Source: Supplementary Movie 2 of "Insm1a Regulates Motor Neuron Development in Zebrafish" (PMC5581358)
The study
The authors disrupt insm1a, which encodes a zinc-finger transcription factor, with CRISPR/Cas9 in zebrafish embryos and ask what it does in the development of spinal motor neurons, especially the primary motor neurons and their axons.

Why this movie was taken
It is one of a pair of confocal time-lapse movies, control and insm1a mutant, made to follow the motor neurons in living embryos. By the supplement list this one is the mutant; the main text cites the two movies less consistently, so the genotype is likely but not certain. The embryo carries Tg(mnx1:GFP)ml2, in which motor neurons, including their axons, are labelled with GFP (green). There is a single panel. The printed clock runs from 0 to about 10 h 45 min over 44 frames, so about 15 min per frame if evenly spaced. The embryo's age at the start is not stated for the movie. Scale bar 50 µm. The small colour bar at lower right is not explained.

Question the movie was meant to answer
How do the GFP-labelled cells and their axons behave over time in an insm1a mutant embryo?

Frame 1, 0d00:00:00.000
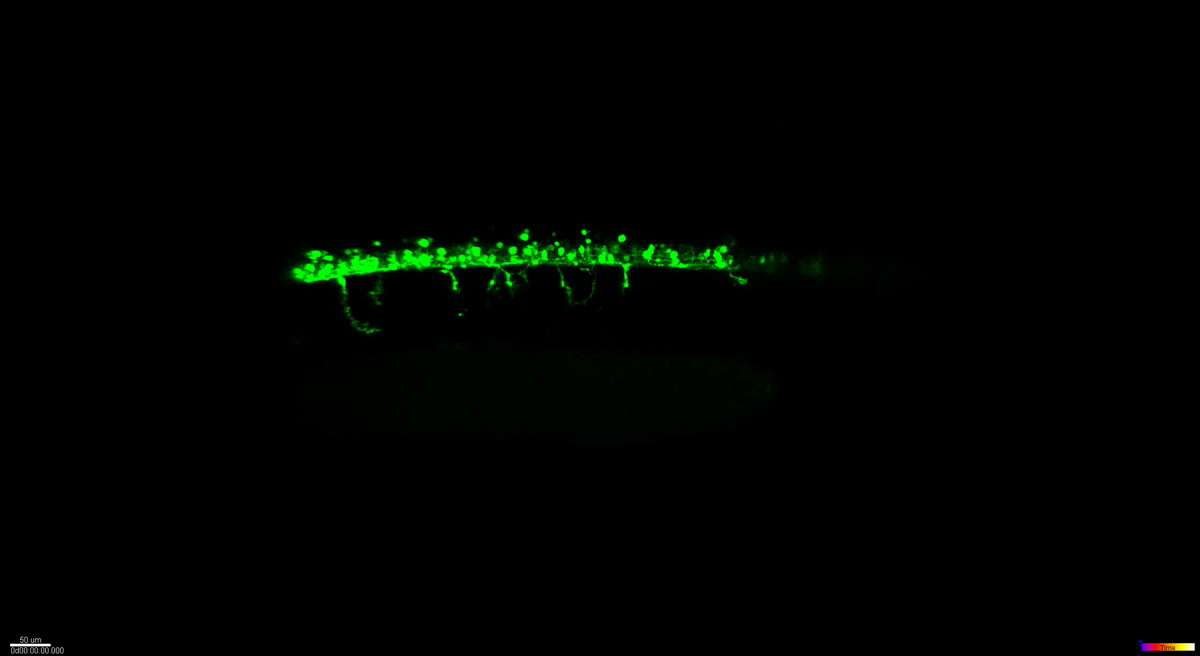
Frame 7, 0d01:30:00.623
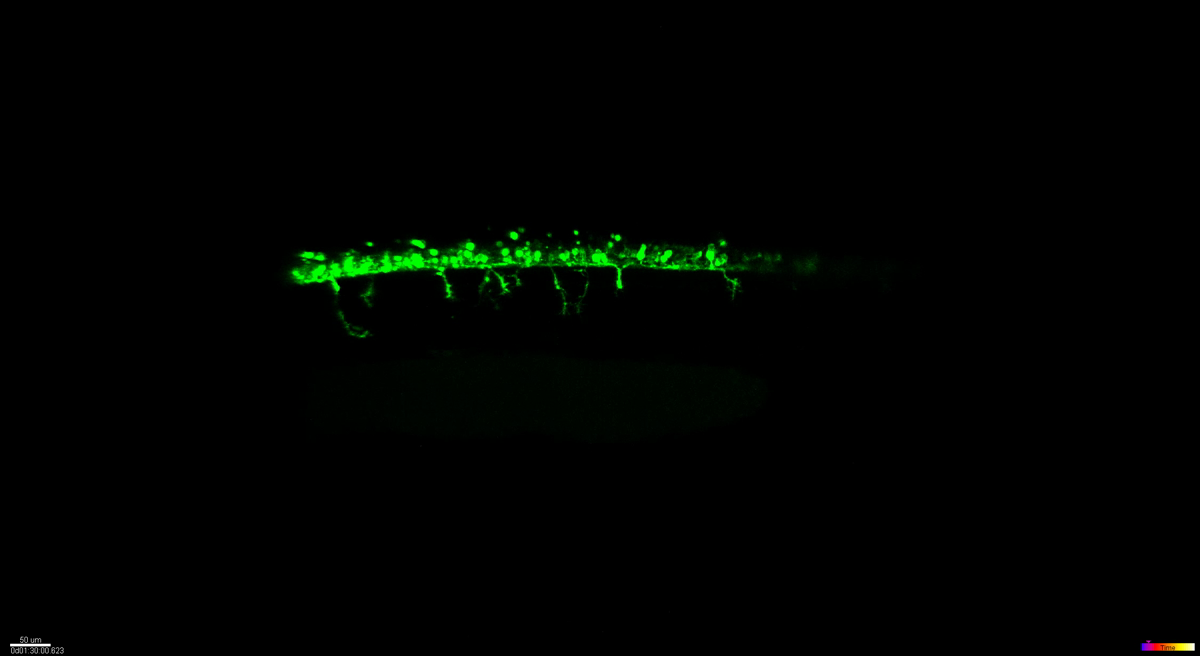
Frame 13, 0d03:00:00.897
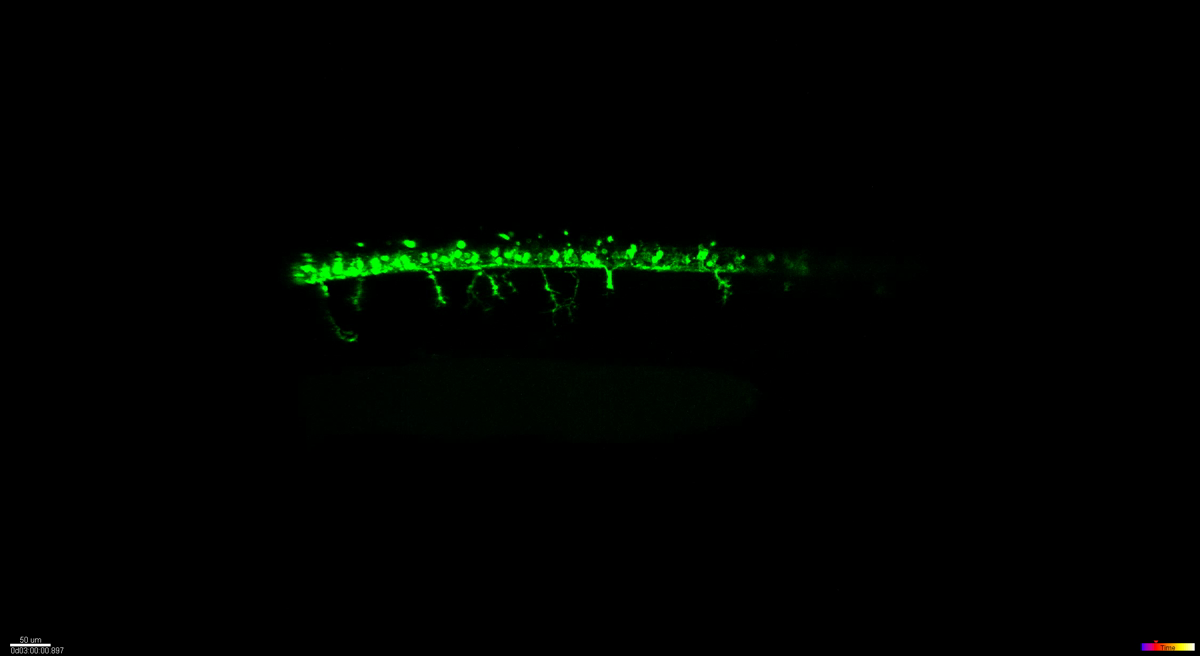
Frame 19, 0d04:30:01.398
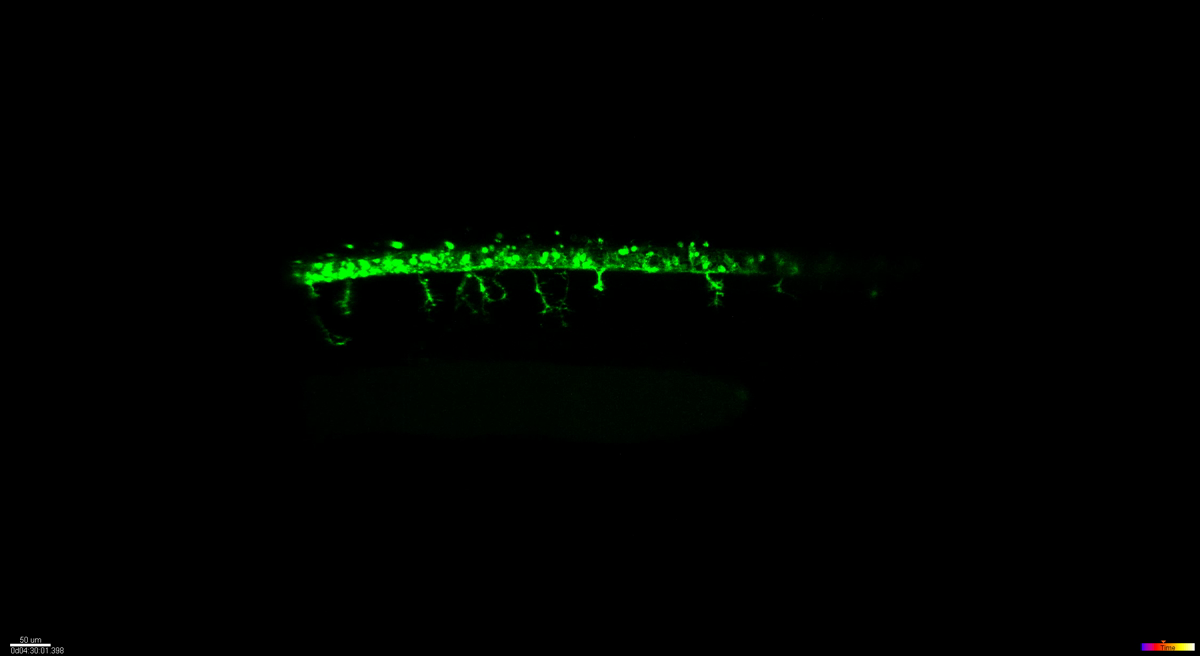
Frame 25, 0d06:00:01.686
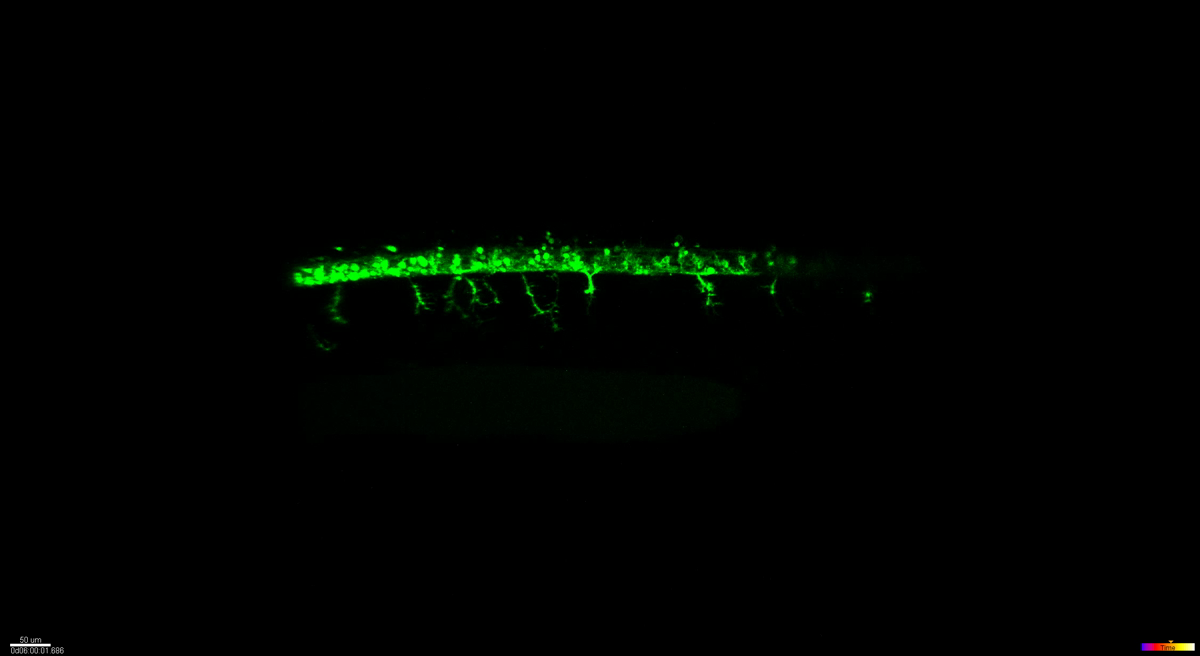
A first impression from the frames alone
The thick axon may carry axons rerouted from the segment with no exit. Seen: the short axon beside the exitless stretch is unusually thick. In the early frames its root appears to spread into the ventral tract toward both head and tail, while the cord over the gap holds labelled cells and a continuous tract. Established: when exit guidance is disturbed, motor axons can travel within the cord and leave through a neighbouring exit. Inference: neurons of the vacant segment may have joined this exit, making a thick bundle whose growth cones share one path. That would link three separate oddities: the gap, the thickness and the long pause.

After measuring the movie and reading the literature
Forked root of motor axon beside a gap
In one insm1a mutant zebrafish, a short motor axon next to a stretch of spinal cord with no axon exit has a root fed from both sides, but three of five exits in the control embryo fork too and control axons are as thick, so the movie gives no good evidence that it carries axons diverted from the empty segment.

The reader saw a short, thick motor axon beside a stretch of cord with no exit, its root spreading both ways, and proposed that it carries axons rerouted from the empty segment. The test that would settle this, labelling single cells above the gap, cannot be run here. There is one such shaft in one mutant.

The gap is real: 136-149 µm to the next exit, against 60-70 µm in the control, so about one exit is missing. The fork is real too, with the caudal arm present in 22 of 22 frames tested. But in the registered average that arm climbs into the cord and reaches a bright soma about 27 µm away, with the rostral arm doing likewise on its side. The centre of the vacant segment would be more than twice as far.

The control shows that such forks do not need a gap. Of five tracked exits, three pass the fork measure in 19-23 of 44 frames, and in two of the averages both arms clearly lead to somata at similar distances. Convergence of a segment's primary motor neurons on one exit is established. Two facts go against my reading. Two control exits never pass, and the mutant root passes in 42 of 44 frames, more than any control exit. Part of this may come from the mutant's bright tract and rounded cells, which also raise the measure at other mutant roots; I could not separate the two.

Thickness depends on the comparison. The shaft exceeds three of four other mutant shafts, and the fourth flanks the same gap, which rerouting could also predict. Against the control it is ordinary: it exceeds two of five shafts in integrated signal, and its width (5.4 µm) lies within their 4.6-6.2 µm. Clipping prevents counting axons.

I favour local convergence on an ordinary exit in a stunted axon, about 70%. This is inference: neither cell identity nor cause was tested. Rerouting from the vacant segment proper remains possible at about 12%, since paths through the tract could not be told from the path to the near soma. A border neuron using the wrong exit is about 10%. Superimposed left and right shafts are unlikely, as they never separate.

The source paper plots the irregular spacing and proposes ectopic exits, citing plexin A3 and semaphorin 3A work; its supplementary figure images could not be displayed. The nearest paper opened, PMC3257087, already describes the common exit and its failure in plexin A3 mutants. All that would be new is a vacant segment's neuron using its neighbour's exit, which this movie does not show. The mutant genotype is inferred from the supplement list.

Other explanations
1. Axons rerouted from the vacant segment proper, about 12%. For: gap, continuous tract, persistent caudal arm, and thickest two of five mutant shafts both flanking the gap. Against: the traceable arm ends at a soma at +27 µm; no process could be followed from the bright cells at about +50-60 px. Least-cost paths from the fork to +50 px scored as well as those to the near soma, so this test neither supports nor excludes it.
2. A border neuron, displaced or belonging to the vacant segment, using this exit, about 10%. For: soma at about +22 px, half-segment line about +28 px. Against: control arms reach about as far in 2 of 5 averages.
3. Left and right shafts superimposed, about 5%. For: doubled axons rostrally in the control suggest both sides are imaged. Against: this shaft never splits in two over 10.75 h and 65 px of drift.
4. Display clipping and depth, about 3% as the sole cause. It limits the brightness comparison, and the two movies may be scaled differently; it does not create the fork.

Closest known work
Nearest opened: PMC3257087 (passages), a review. Same: CaP, MiP and RoP converge on one exit; in sidetracked (plexin A3) mutants MiP and RoP bypass it, extend rostrally away from it or exit ectopically. Differs: another gene, and the passages do not describe a vacant segment's axons joining a neighbour's shaft. Left as new: only that last possibility, which is not shown here.
PMC5147773 (passages): CaP soma normally over its exit, shifted rostrally in mypt1 mutants. Same: soma-exit offset. Differs: direction, no vacant segment.
PMC5581358 (source, opened): irregular CaP spacing; ectopic exit proposed.
PMC7135881 (passages): Sox2 loss; cites the insm1a spacing defect; no rerouting in passages returned.
Primary plexin A3 papers (Palaisa and Granato 2007; Feldner 2007) did not come up in search and were not opened.

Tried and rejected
Axon count from brightness: rejected, clipped pixels and unknown scaling. Least-cost path to mid-gap: uninformative. Fork index at selected frames only: replaced by all 44 frames, which showed control forks to be less persistent than the first version of this report implied. Fork index at crowded mutant roots: inflated by the bright tract, not used as evidence. Automatic ridge trace of the arm: jumped onto somata, replaced by registered averages. Checks used wrong crop coordinates.

